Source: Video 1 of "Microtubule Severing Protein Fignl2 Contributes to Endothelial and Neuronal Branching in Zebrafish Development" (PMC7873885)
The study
The authors disrupt fign, fignl1 and fignl2, three related genes of the fidgetin family of microtubule-severing proteins, in zebrafish using CRISPR/Cas9 mutants and, for fignl2, morpholino knockdown, and examine embryo form, behaviour, blood vessels and neurons.

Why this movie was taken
To observe spontaneous movement, an early behaviour used to assess the motor circuit. Live embryos at 28 hours post-fertilization are filmed. Left panel, labelled "control MO": embryos injected with a standard control morpholino. Right panel, labelled "fignl2 MO": embryos injected with a splice-blocking morpholino against fignl2. Injections in the study were made at the 1-cell stage. The view appears to be ordinary colour transmitted light, with no fluorescent marker. Several embryos are visible in each panel, some cut by the edge. The printed clock runs from 00:00 to 00:12, probably minutes:seconds (format not stated). No scale is given; the strain used for this movie is not stated.

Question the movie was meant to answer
How do the embryos in each group move during the recording, and is there any difference between the groups?

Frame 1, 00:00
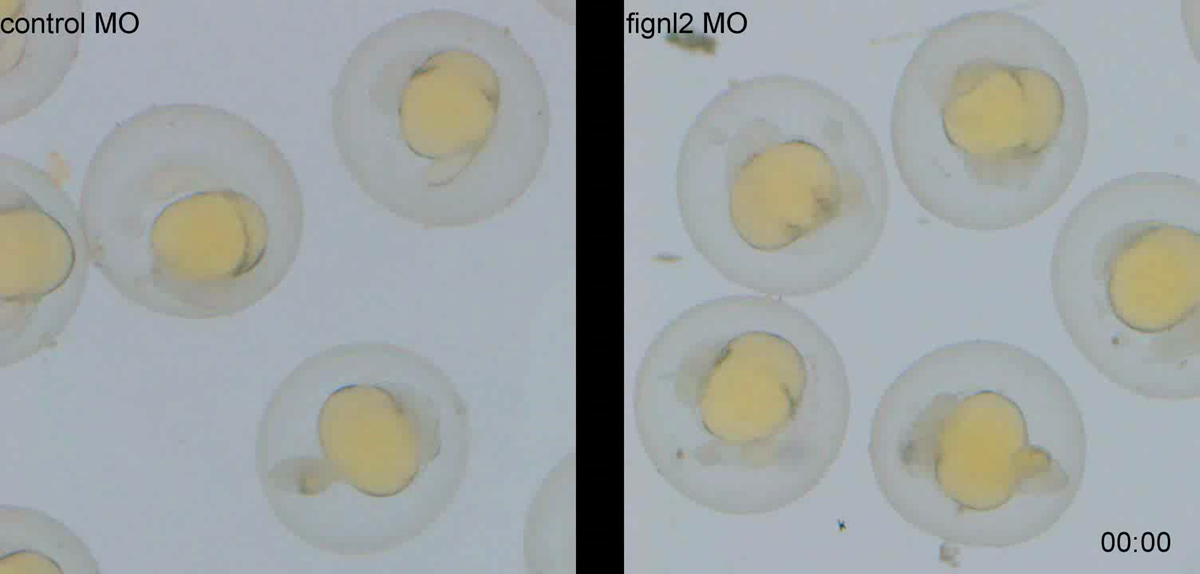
These are zebrafish embryos at 28 hours, each still enclosed in its chorion, with a pale, translucent body curled around an opaque yolk that feeds it. At this age the trunk can bend without any stimulus. In other studies, pacemaker interneurons in the spinal cord, coupled early on by gap junctions, excite motor neurons whose axons drive the muscle on one side of the body, then often the other. This coiling begins at about 17 hours, peaks within a few hours and becomes sparser by about 28 hours, so a healthy embryo may rest for seconds between bends.

The experiment asks whether the circuit still produces that output when splicing of fignl2 transcripts is blocked. Fignl2 belongs to a family that cuts microtubules, and motor axons need remodelled microtubules to grow and branch, so poor wiring is one plausible route to altered movement; weak muscle or general delay are others. Maternal, already spliced transcript would escape this morpholino.

For now both groups are intact, with yolks unruptured. A slender, looped tail shows beside the yolk of one control; the morphants' bodies are mostly faint or hidden behind yolk, so their form is hard to compare. A single frame cannot show who is moving.

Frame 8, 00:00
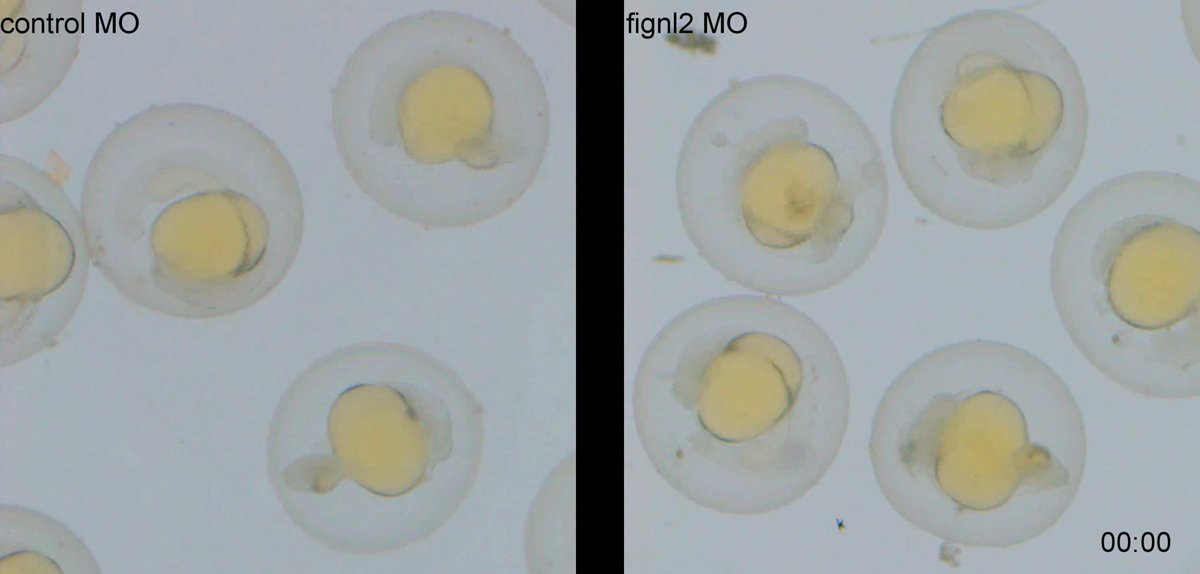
Embryos in both groups move within this first second, so fignl2 knockdown has not abolished movement. In the upper control, the tail loop beside the yolk sweeps to the other side within a few frames and then settles more slowly, while the yolk turns with the trunk. This fits a spontaneous coil: motor neurons probably fire a brief burst, muscle on one side shortens, and the body then relaxes as the drive ends.

Among the morphants, the upper-left embryo stays nearly still until the end of the interval, then turns abruptly, so its yolk presents a different face and its trunk emerges beside it. Its lower neighbour rolls slightly earlier. Its chorion stays in place, so the trunk muscles are probably turning the body inside it.

The lower control instead drifts together with its chorion, without a clear bend, so that is passive transport. So short a sample cannot compare coiling rates.

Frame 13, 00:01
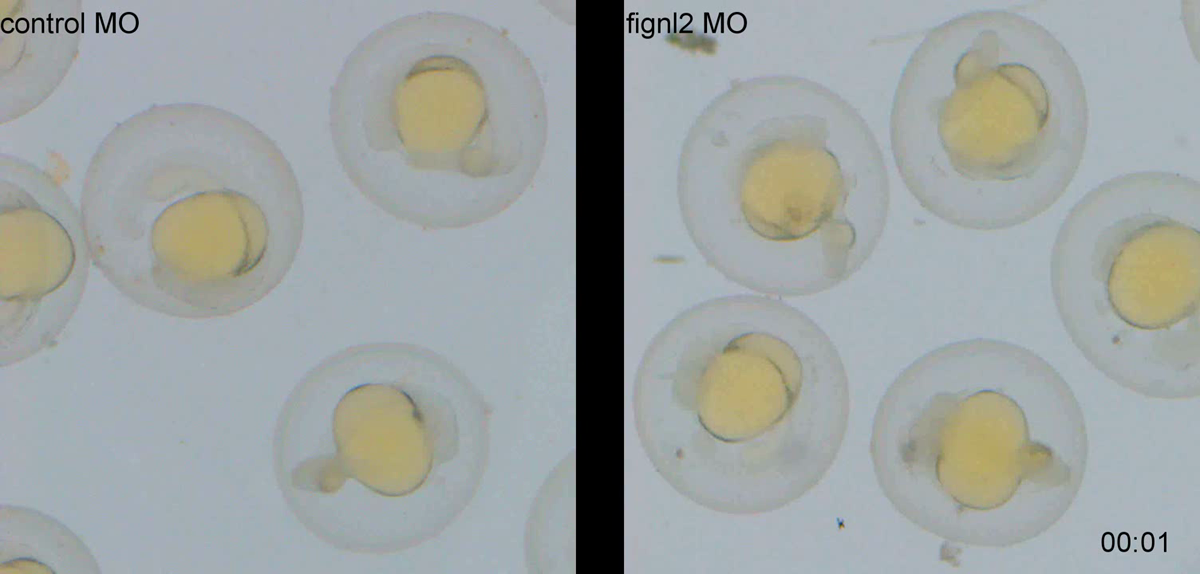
A third fignl2 morphant now coils, so the knockdown embryos' spinal circuit and trunk muscle can still generate bends in several individuals. The upper-right morphant is almost still at first, then its yolk turns over a few frames and a pale part of the body emerges on the far side, with most of the movement done before the interval ends. Its chorion stays put and its immediate neighbours do not start with it, so a burst within its own motor circuit is more likely than a shared disturbance.

The upper-left morphant is finishing its earlier turn: the body beside its yolk swings on with smaller steps, probably as muscle drive fades and the bent trunk recoils. The upper control also keeps turning slowly, which could be late relaxation or a weak second contraction.

A control cut off by the lower edge is active too: its yolk drops away in a single step and then creeps back while its chorion stays put, which fits a coil followed by relaxation. The other embryos mostly rest, and the lower control still drifts with its chorion. Pauses are expected at 28 hours, so this does not yet separate the groups.

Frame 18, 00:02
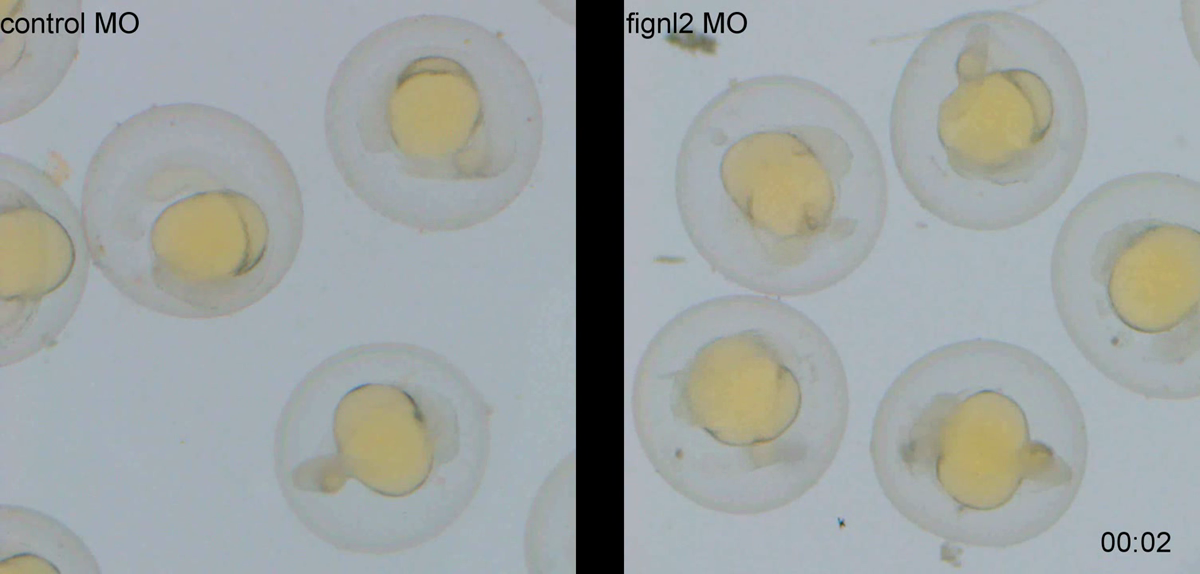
Two fignl2 morphants coil almost together, and the upper-left one does so soon after its previous turn, so the knockdown circuit can fire again after a short pause. Its trunk is settled at first, then the yolk swings abruptly to a new face over about two frames and the protruding body part shifts beside it; little moves afterwards. This could be a second burst to the opposite side, as left and right motor pools often alternate in zebrafish coiling, but the view does not show which side shortened.

The lower-left morphant rolls over the same frames and then holds its new posture. Its chorion stays put and the other morphants do not join in, so the shared timing may be chance, although a mechanical nudge between these close neighbours cannot be excluded.

The upper-right morphant makes only small settling movements. The fully visible controls make no new clear coil; the upper one mainly drifts with its chorion. Morphants lead in this brief sample, but a few quiet controls do not establish a difference in rate.

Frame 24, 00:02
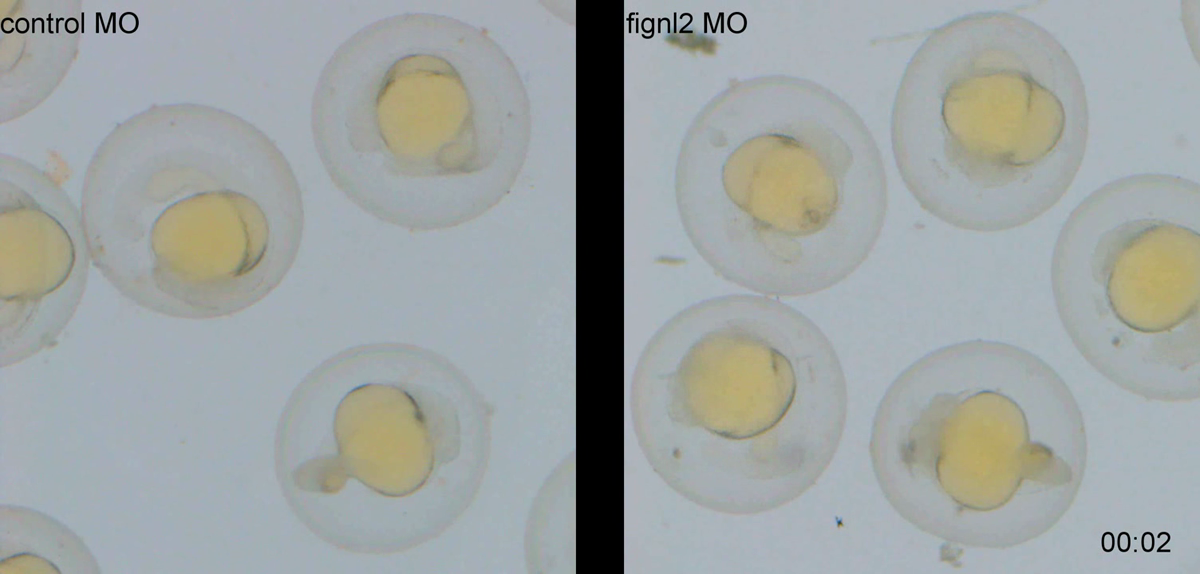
The upper-right fignl2 morphant coils again, about one and a half seconds after its previous turn began, so a second knockdown embryo shows that its motor circuit can re-fire after a short rest. Its posture holds for most of the interval. Then, from one frame to the next, the yolk turns and the body part protruding beside it disappears from view, with almost no movement afterwards. The embryo is back in much the posture it held before that previous turn, so this may be a bend to the opposite side. Release of a held bend could contribute, but so abrupt an onset suggests a synchronous motor neuron burst.

The upper-left morphant mostly rests while its faint tail shifts slightly, and only starts to turn its yolk in the last step, about a quarter of a second after its neighbour. The lower-left one rolls gradually, which could be relaxation after its last coil or a weaker new contraction. The staggered starts, and the stillness of the lower-right morphant, argue against one shared disturbance.

The fully visible controls show no new coil: the upper one keeps its posture while drifting with its chorion, and the other two rest. Morphants remain the more active group here, but resting controls may simply be between bursts.

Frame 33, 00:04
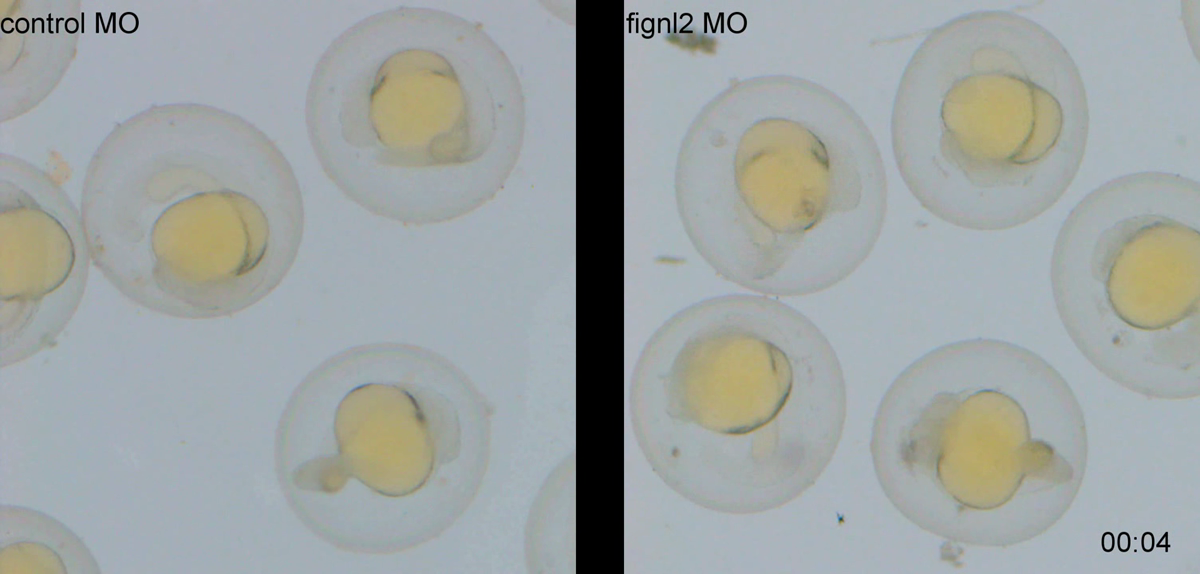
The upper-left fignl2 morphant fires yet again, in two phases, so its motor circuit is now generating repeated movements with only about a second between them. Its yolk first rolls over a few frames, continuing a turn that had just begun, while a pale, looped part of the trunk or tail emerges beside it. The embryo then almost holds that posture before turning abruptly over the last two steps, with the yolk presenting a new face and the tail extended toward the chorion wall. The pause between the two phases suggests separate motor bursts, perhaps on opposite sides. Recoil could contribute to either phase, but the abrupt second turn after a hold probably needs fresh muscle contraction.

The upper-right morphant and the lower-left one make only slight settling movements, and the lower-right morphant stays at rest, so activity varies among knockdown embryos too.

The three fully visible controls still show no clear coil; the upper one mostly drifts with its chorion. The control cut off by the lower edge does move: its yolk rises to show a rounder face in a single step, about two and a half seconds after its earlier turn. The imbalance persists among whole embryos, but control circuits are not silent, and rests of this length remain compatible with sparse coiling at 28 hours.

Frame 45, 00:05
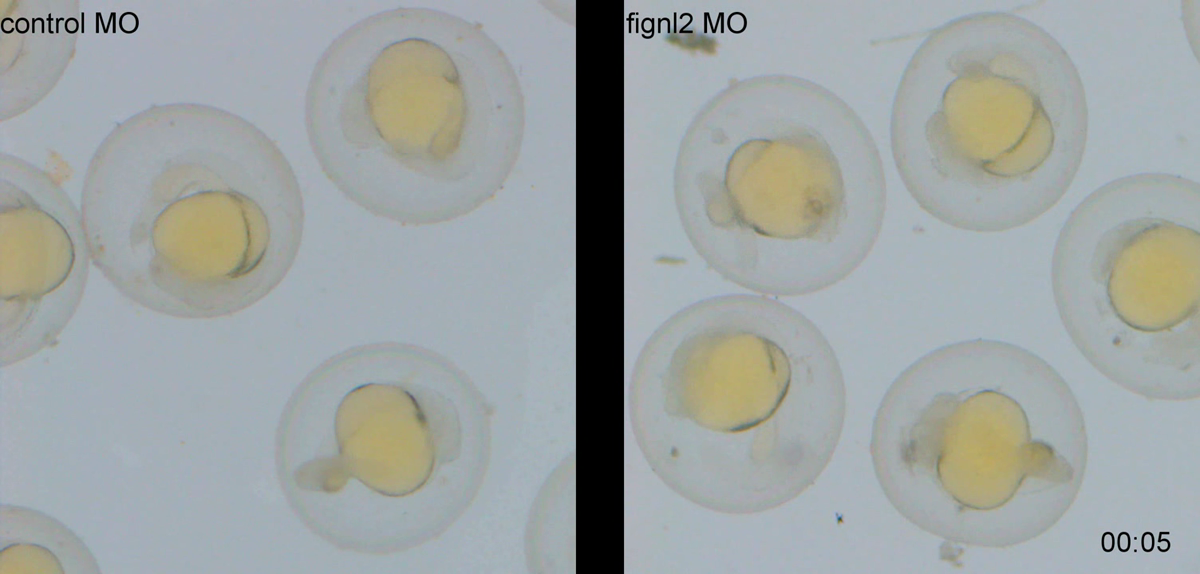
Two fully visible control embryos now coil, so their motor circuits were between bursts during the quiet seconds, as earlier notes allowed. The left control holds still, then abruptly rolls its yolk as a pale, looped body part shifts beside it. It returns toward its starting posture over several frames, fitting a brief muscle contraction followed by relaxation. The upper control rests almost throughout, then turns its yolk sharply in the last step.

The knockdown circuits keep re-firing. The upper-right morphant rolls early, pushing part of its trunk or tail out beside the yolk, then nearly holds for most of a second before another sharp turn. The upper-left morphant first settles as its tail draws in, probably recoil, and then turns abruptly.

These two morphants start their late turns in the same frame, and the upper control follows one frame, about an eighth of a second, later. A nudge shared by the two neighbouring morphants cannot be excluded, but the lower control and both lower morphants stay nearly still, so a coincidence of independent bursts is more likely. The imbalance narrows, but the two active morphants still repeat their coils more often.

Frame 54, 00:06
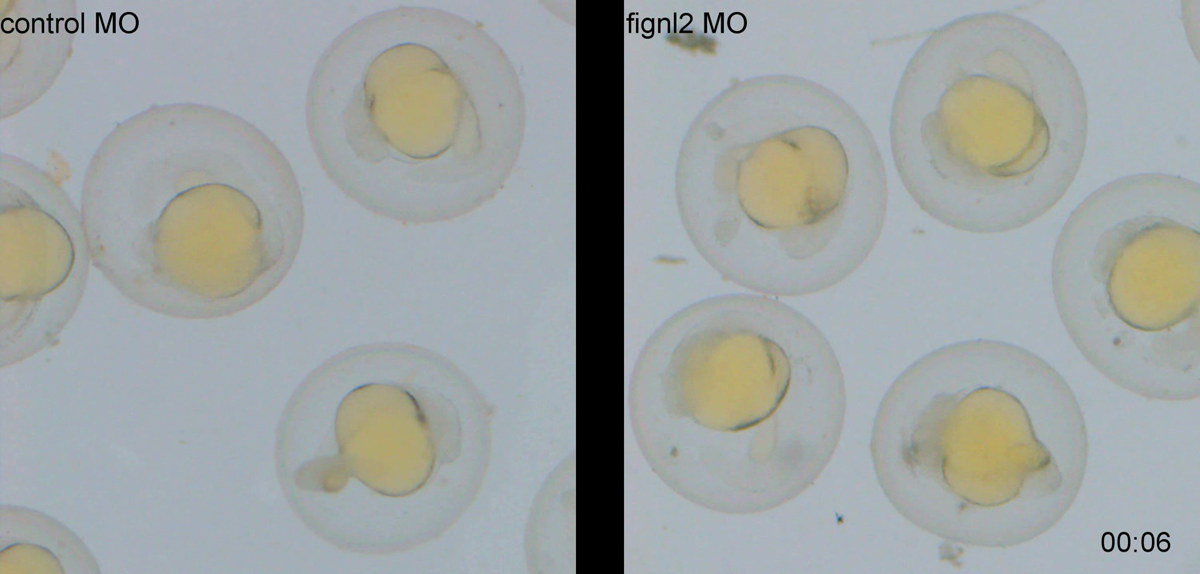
The upper-left fignl2 morphant fires again after a brief rest, so its motor circuit keeps re-arming within about a second. It holds its posture, its tail starts to shift, and then the tail swings out toward the chorion wall as the yolk turns. Almost at once the yolk rolls on to a two-lobed face and the tail folds back. This out-and-back sequence could be a bend and counter-bend from alternating motor pools, or one contraction followed by recoil.

The left control also coils a second time, nearly two seconds after its first turn began, so re-firing is not peculiar to the knockdown. Its yolk turns progressively over the last three steps and is still moving as the interval ends, so this coil is slower than its single-step first one, perhaps because fewer motor units join or the trunk pushes against the chorion. The upper control and upper-right morphant instead turn gradually, as expected of relaxation after their last sharp turns.

The lower-right morphant, quiet until now, begins to shift: the body part beside its yolk draws in over the last steps. This may be the start of a coil or a weak contraction. The lower control still rests, and the lower-left morphant barely moves, so activity differs between embryos within each group.

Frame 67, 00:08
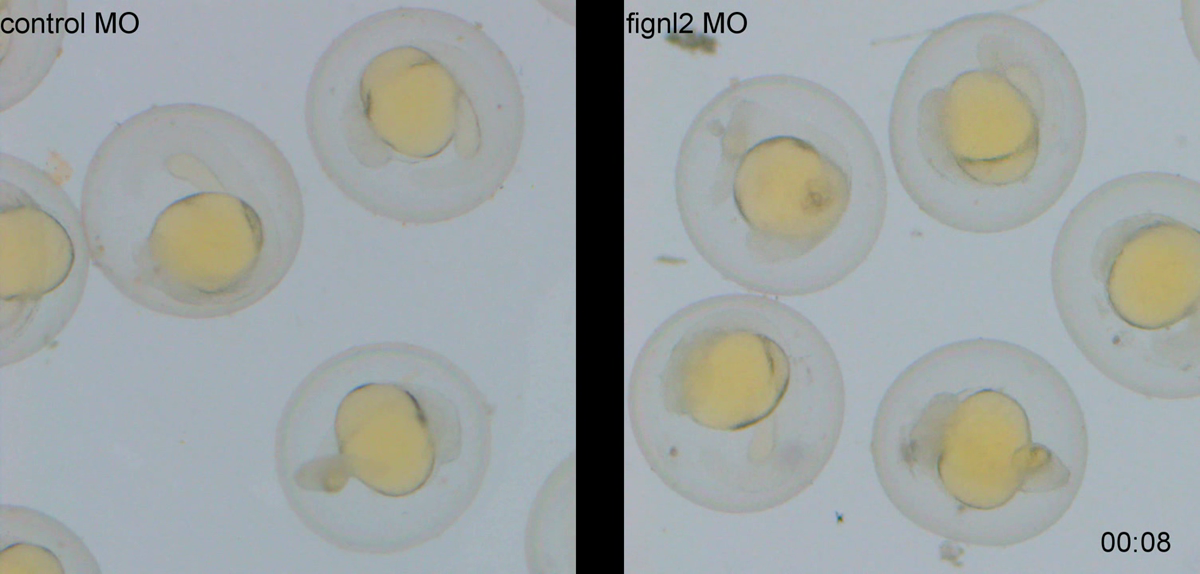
The two upper fignl2 morphants fire again while the controls only finish earlier movements, so repeated coiling remains concentrated in these two knockdown embryos. The upper-left one rests for about half the interval, then its yolk turns abruptly and its body shifts on in smaller steps, fitting a motor burst followed by relaxation. The upper-right one first rolls as its tail folds near the chorion wall, holds that bend briefly, then turns sharply to a two-lobed face. The hold between two fast phases suggests separate bursts, perhaps on opposite sides, although a sudden release of the bent trunk could contribute to the second.

The left control's last coil carries its tail out beside the yolk early on, and the embryo then settles. The lower-right morphant's protruding body part shifts slightly and stops without a sharp turn, so its earlier movement was more likely a weak contraction than the start of a full coil. The lower-left morphant and the other controls mostly rest, so the difference still depends on a few embryos.

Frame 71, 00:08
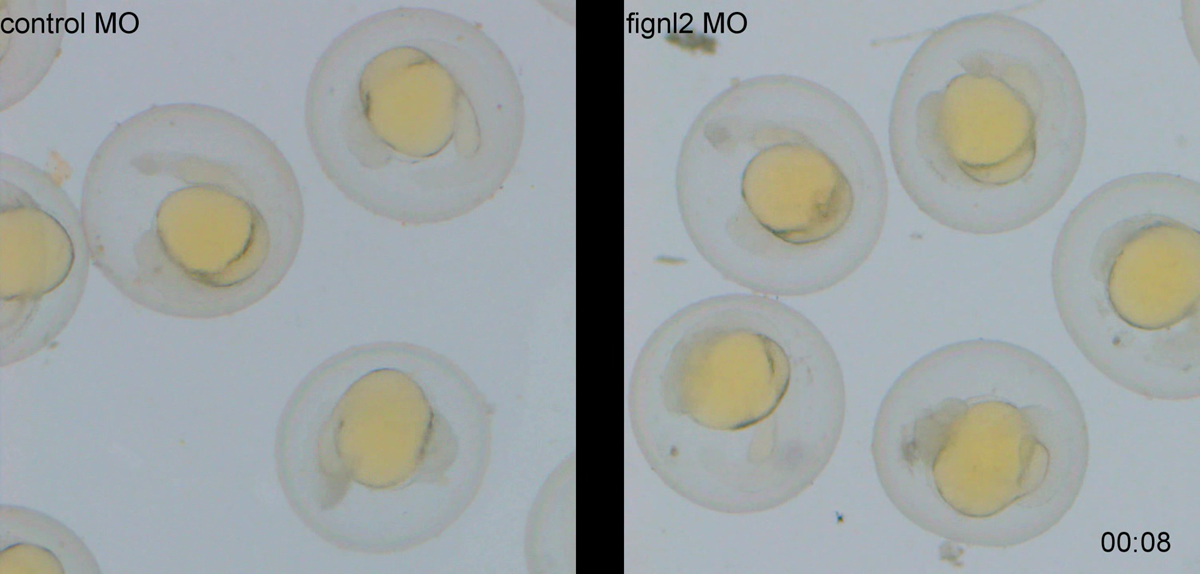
The lower control now makes its first clear coil, so its motor circuit was resting earlier and can drive the trunk. Its posture holds, the yolk begins to turn, and then in the last step the protruding body part swings in alongside the yolk while the chorion stays put. The left control starts in the same step: its yolk rolls to a two-lobed face and its tail straightens along the chorion wall. This is its third coil in a little over four seconds, so repeated coiling also occurs in a control, though at about two-second intervals rather than the shorter ones of the upper morphants.

The lower-right fignl2 morphant goes first, with its first sharp turn, drawing its protruding part in over two steps and then nearly holding, as expected of a brief, synchronous muscle contraction. The upper-left morphant fires shortly afterwards, its tail sweeping out as the yolk rolls over two steps. It starts in the same frame as the two controls; as the groups appear to have been filmed in separate fields, that match is probably chance, but a nudge shared by the two controls cannot be excluded. The upper-right morphant only settles; the lower-left morphant and upper control rest. Both groups are now comparably active, at least briefly.

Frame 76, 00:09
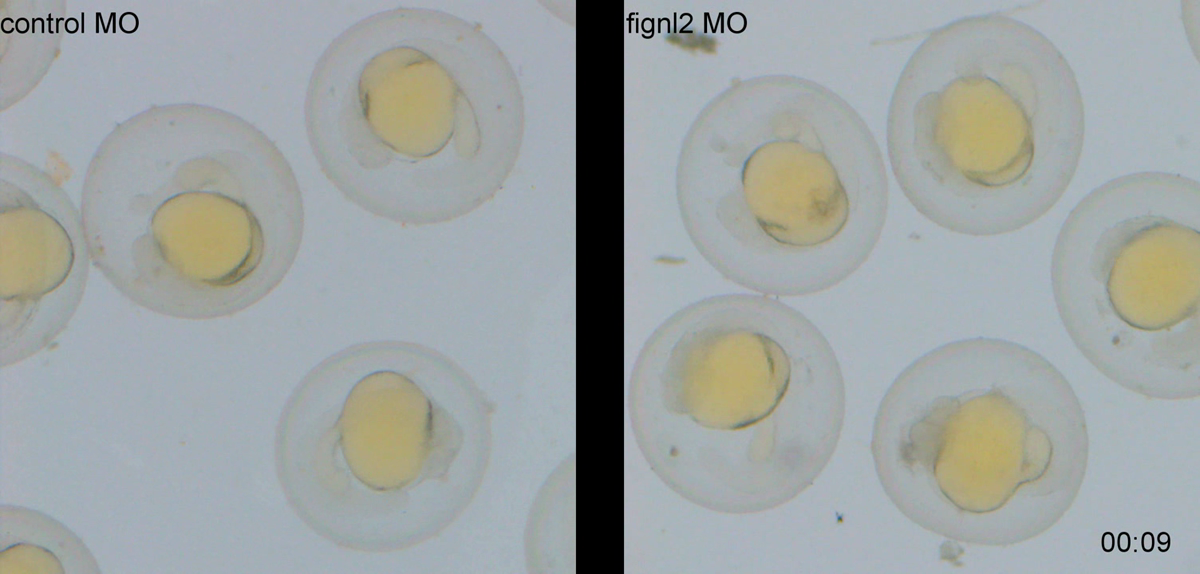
Most of the active embryos in both groups are now relaxing after their last bursts. In the left control and the upper-left fignl2 morphant, the outstretched tail draws back into a loop beside the yolk as the yolk turns. Most of this happens in the first two or three steps, followed by only small movements, as expected when motor drive ends and the bent trunk recoils. Recovery in this morphant looks much like the control's, though one pair cannot rule out subtle slowing.

The lower control is still completing its coil: its tail folds beneath the yolk and the tip sweeps across over the first few steps, then grows faint while a curved part of the trunk or tail stays visible beside the yolk. This could be the same bend carrying on or a counter-bend.

The upper-right morphant makes no new turn. A faint loop of its body stays beside the yolk and its two-lobed face barely changes, so even this frequently active embryo rests between bursts. The lower-right morphant rolls slightly as a rounded loop forms beside its yolk; the upper control and lower-left morphant rest. This lull does not separate the groups.

